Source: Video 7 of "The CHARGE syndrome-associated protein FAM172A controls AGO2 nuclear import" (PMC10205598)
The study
The authors use mouse cells and patient-derived human cells to study FAM172A, its interaction with the small RNA-binding protein AGO2, and how these proteins are distributed between nucleus and cytoplasm.

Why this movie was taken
It tests whether two FAM172A molecules associate in living cells. Mouse Neuro2a (N2a) neuroblasts were transfected with two FAM172A fusions, one carrying the N-terminal and the other the C-terminal half of the yellow fluorescent protein Venus. Neither half fluoresces alone; the signal (shown green) appears when the halves come together (bimolecular fluorescence complementation, BiFC). This appears to be the vehicle-only (ethanol) control for an ivermectin-treated companion movie. Single panel, live confocal imaging; no nuclear marker is evident in the two frames seen. The methods state images every 20 min for 5 h, but the file has 19 frames, so exact frame timing is unsure. No clock or scale bar is legible.

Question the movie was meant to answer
Where in the cells is the BiFC signal, and does its intensity or distribution change over time?

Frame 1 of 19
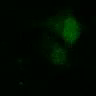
FAM172A molecules already sit close enough to one another in at least one of these N2a neuroblasts to rebuild Venus, since neither half fluoresces alone. In earlier work on N2a cells, FAM172A was found in both nucleus and cytoplasm, and knocking it down reduced nuclear entry of AGO2 [PMC11984834]. Nuclear proteins of this kind usually enter through importins, and ivermectin inhibits the importin α/β route. With vehicle alone, that import should run normally, so this movie sets the baseline for where the paired molecules reside. Joined Venus halves are essentially irreversible [PMC3185054], so the signal records accumulated pairing rather than moment-to-moment binding, and it cannot by itself distinguish direct contact from shared membership of a complex.

At the start, the complemented Venus is concentrated in one compact oval body, with a haze about a third as strong on one side that narrows to a slender tip. The oval is probably a nucleus and the haze its cytoplasm, drawn out toward a process as in a neuroblast; a wholly rounded cell body fits less well, though there is no nuclear marker. A second, dimmer and grainier body lies close by with a still fainter haze of its own, probably a neighbouring cell that took up less of the two plasmids or lies partly out of focus. Any other cells present make too little complex to detect, as expected when transfection reaches only some of them.

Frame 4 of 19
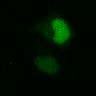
FAM172A pairs are building up in the brighter cell faster than they are lost, and almost all of the gain is in its compact body. Complemented Venus there rises at every step, while the adjoining haze stays faint. With import unimpeded, newly made fusions are probably entering the nucleus and pairing there, or arriving already paired. Because joined halves rarely separate and Venus takes time to mature, the rise need not mean stronger affinity. Some of it could also come from the cell settling into focus.

The body has become bean-shaped, its hollow facing the haze, which now shows small dark gaps. This strengthens the reading of a nucleus beside its cytoplasm: the centrosome and Golgi often sit in such a hollow, and organelles would exclude the protein.

The dimmer neighbour gains only slightly but becomes a broader, smoother oval and moves somewhat away. That fits a second nucleus turning or coming into focus, with less complex.

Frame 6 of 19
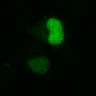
The brighter cell keeps concentrating FAM172A pairs in its probable nucleus: complemented Venus rises there again at each step, by almost a fifth in all, while the adjoining haze, the likely cytoplasm, dims by about a quarter. A contrast that grows while the haze weakens fits continuing import and nuclear retention better than brightening of the whole cell, though a changed focal plane could also dim the haze. The signal fills the body without lasting bright spots, so the pairs look broadly spread through it rather than gathered in a few foci.

The body also narrows slightly, lengthens and becomes rod-like, and its hollow toward the haze deepens. A nucleus pressed by its cytoskeleton or turning in the optical section could do this. Its area in the section hardly changes, so the signal summed over the body rises too, and squeezing the same complex into a smaller outline cannot account for the gain.

The dimmer neighbour shrinks and tapers to one side. It brightens by a similar fraction, but its smaller area leaves its total about unchanged, which fits reshaping or tilting better than new complex. Both bodies shift the same way, so this is probably field drift more than migration.

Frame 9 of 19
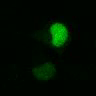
The brighter cell holds its FAM172A pairs in the probable nucleus, where complemented Venus makes a last gain of about a tenth at the first step and then levels off. Summed over the whole body the signal hardly changes, so part of that gain goes with a temporary narrowing of the outline. The likely cytoplasm persists as a faint wedge but keeps dimming, by about a fifth, so the nucleus-to-cytoplasm contrast still grows. Continued import of a dwindling cytoplasmic pool would explain this, as would a wedge moving out of the optical section. The dimmer neighbour loses a little brightness, which argues against a field-wide rise in illumination. Probably each cell's level follows its own plasmid dose and rate of fusion synthesis.

The bright body stays rod-like at first, tilts, then shortens and widens into a rounder bean with a shallower hollow. The narrowing therefore proves reversible, as expected of a deformable nucleus whose cytoskeletal load eases, or one turning in the optical section. Its fine graininess shifts from frame to frame, so it does not show that pairs are gathering in foci.

The neighbour also reshapes, its taper blunting before one edge bulges toward the brighter cell. Both bodies again shift together, consistent with continued drift.

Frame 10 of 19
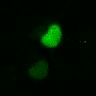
The brighter cell's probable nucleus folds sharply within this single step, while its FAM172A pairs stay inside. The shallow hollow deepens into a cleft and one end swings out as a lobe, giving a heart shape. Complemented Venus fills both lobes about equally and is no brighter overall, so the pairs seem free to spread through the deformed body, and this is a change of shape rather than of amount.

The cleft and the faint haze it faces turn together by roughly 50° around the body. This favours rotation of the nucleus along with the cytoplasm seated in its hollow, perhaps of the whole cell, as at least part of the event. The centrosome and its microtubules may be pressing into that side and deepening the fold. The two lobes stay broadly joined, so nothing here shows division. The haze gains no Venus, which argues against the envelope having opened and spilled its contents.

The dimmer neighbour becomes more compact at similar brightness. Both bodies shift together again by a similar distance, so drift explains most of the displacement but neither the folding nor the turn.

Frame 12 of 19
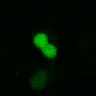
The brighter cell's probable nucleus pinches into two rounded lobes joined by a waist, and its FAM172A pairs remain inside. The cleft first becomes shallower as one lobe broadens, then deepens abruptly into the dumbbell. Complemented Venus differs by only about a tenth between the lobes and is continuous through the waist, with no overall gain, so the amount of complex changes much less than the shape.

The cleft and the faint haze swing round together by a further quarter turn or more, in the same sense as before. This supports the haze being cytoplasm seated in the hollow and suggests that the whole cell, or its nucleus and centrosome together, is turning. The haze falls to about half its strength during the swing, probably because the cytoplasm tilts out of the optical section or loses more complex to the nucleus. A deeply lobed nucleus fits, but so do two touching nuclei coming into view. Division has to be considered; if the body were a whole cell, this waist could be a furrow. However, no spread of Venus marks envelope breakdown, and the lobes have not separated.

The dimmer neighbour briefly indents, then becomes a smaller, slightly fainter oval, probably turning or leaving focus.

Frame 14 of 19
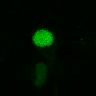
The brighter cell's probable nucleus rounds up again, and its FAM172A pairs remain inside. The two lobes give way to one nearly round body within a single step, and it then flattens slightly into a smooth oval. Its area stays within about a tenth of the dumbbell's, and complemented Venus is about as bright and still evenly spread, so the paired protein is retained through a large change of shape.

This reversal counts against division: a furrow would normally deepen until the halves part. Two separate nuclei also fit less well, since the single body is larger than either lobe. More likely, one pliable nucleus was indented and then released, or turned to show a rounder face. Turning has support, because in the same step as the rounding the very faint haze, probably cytoplasm, moves a further quarter turn around the body in the same sense, and then stays put. It now reaches toward the dimmer neighbour, perhaps as a process touching that cell, but it gains no obvious Venus.

The neighbour becomes angular, then narrows into a rod at similar brightness, so its shape also changes without a matching change in complex.

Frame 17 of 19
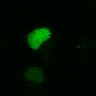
The brighter cell's probable nucleus is indented again, and its FAM172A pairs stay inside it. The smooth oval first gains a hollow, which nearly flattens and then returns as the body narrows into an oblique bean. The hollow again opens onto the faint haze, so the pressing structure probably lies in that cytoplasm, perhaps the centrosome with its microtubules or the packed organelles around it. The haze keeps its place beside the body this time, so the renewed hollow needs no large rotation in the plane of view, though tilting remains possible. The body stays single, which further weakens division; the comb-like edges come from scanning or video, not from protrusions.

Complemented Venus remains evenly spread with no gain, and the haze remains a trace. The signal is not clipped at the top of its range, so a further rise is not being hidden. Under vehicle, then, the complex appears to have reached a plateau in amount and location, with synthesis roughly balancing loss.

The dimmer neighbour changes from rod to bent body to wedge to compact oval at similar brightness, again consistent with a pliable or turning nucleus holding less complex.

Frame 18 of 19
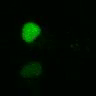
The brighter cell's probable nucleus relaxes again, with its FAM172A pairs still inside. Within this one step the oblique bean shortens into a rounded body, and its hollow flattens to a nearly straight edge on the side of the haze. Release of a local indentation, or rotation, would explain this. Blended scan lines in the previous frame may have exaggerated its length, so the true shape change could be smaller.

Complemented Venus is about as bright as before and fills the body without distinct foci, while the haze is barely detectable. Repeated deformation therefore has not visibly spilled the complex, which fits an intact envelope and the plateau under vehicle.

The dimmer neighbour becomes a lopsided oval tapering away from the haze side, at similar or slightly lower brightness. Both bodies shift in roughly the same direction, but the brighter one goes farther, so drift alone does not cover it; its nucleus or whole cell probably also moved.

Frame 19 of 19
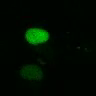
The brighter cell's probable nucleus lengthens into a smooth oval while keeping its FAM172A pairs inside. Its long axis now lies crosswise, with a broad, nearly unindented side facing the faint haze, so the nucleus has probably turned or been stretched as local pressure eased. Complemented Venus is about as bright as before and fills the body. A few tiny dark points could be nucleoli excluding the complex, but they are no clearer than the shifting grain.

The dimmer neighbour loses its taper and becomes a fuller oval at similar brightness. It moves less than the brighter body, again pointing to some cell or nuclear movement beyond drift.

Across the movie, then, complex in the brighter cell rises early and levels off, without visibly relocating to the cytoplasm. This fits steady nuclear import and retention under vehicle, though only two cells are visible, neither has a nuclear marker, and stable BiFC would be slow to report pairs separating.

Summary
FAM172A molecules in two N2a cells lie close enough to rebuild Venus, and the complex collects in one compact body per cell, probably the nucleus. Import and retention of the fusions would explain this, with vehicle leaving importins unblocked. In the brighter cell, complemented Venus rises more than twofold from frame 1 to about frame 7, then stays within about a tenth of that level to frame 19. The faint haze beside it, probably cytoplasm, holds until frame 4, dims steadily to about frame 12 and remains a trace, so the body goes from roughly 3 times to more than 14 times the haze. The early rise probably reflects continued fusion synthesis, pairing and Venus maturation, with some possible help from focus.

The brighter body meanwhile becomes rod-like (frame 6), folds (frame 10), forms a dumbbell (frame 12), rounds up (frames 13 to 14), indents again (frame 17) and ends as a smooth oval (frame 19). Its signal stays inside throughout. The dimmer neighbour also reshapes; it gains about two fifths in brightness by frame 7 and then loses part of that. At 20 min per frame, 19 frames would span 6 h, not the stated 5 h, so frame numbers are safer than hours.

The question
The movie answers the question partly. The BiFC signal is concentrated in one compact, probably nuclear body in each of two cells, with a weak and dwindling share in the brighter cell's likely cytoplasm (frames 4, 9 and 17). Its intensity in the brighter cell rises between frames 1 and 7, then levels off; this is not display saturation, since the signal never reaches the top of its range. The distribution becomes more nuclear, never less; the body's shape changes strongly (frame 12). The signal supports close association of FAM172A molecules, but without a non-interacting BiFC control it does not prove specific or direct pairing. Two cells, no nuclear marker and uncertain focus limit the answer. In the companion ivermectin movie, the bright cell's signal is also compact at first but fills the whole cell body abruptly between its frames 12 and 13, which never happens here. One bright cell in each movie cannot establish a drug effect.

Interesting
The brighter cell's probable nucleus folds to a dumbbell and recovers (frames 9 to 13). This could mean a pliable lamina under centrosomal or cytoskeletal load, although rotation could mimic it. I am confident of the outline change, less so of its cause. Z-stacks with lamin and tubulin markers, plus nocodazole or blebbistatin, would test it.

The faint haze swings about two thirds of a turn around the body, all in one sense, between frames 9 and 13, and then stays put; the hollow turns with it through frame 12 and faces it again when it reappears (frames 15 and 17). The turn coincides with the folding and rounding, so one rotation may underlie both. The cell may be reorienting its nucleus–centrosome axis, as some migrating cells do, or rolling as a whole. My confidence is moderate because the haze is faint and the largest steps are about a quarter turn. Centrosome and membrane markers with faster imaging would separate these.

The two cells hold different amounts of complex, and only the brighter one rises strongly. Plasmid dose probably explains this, but pairing could also increase disproportionately with concentration. I am unsure. Co-expressing a reference fluorophore, measuring both fusions and comparing pairing-deficient mutants across many cells would tell.

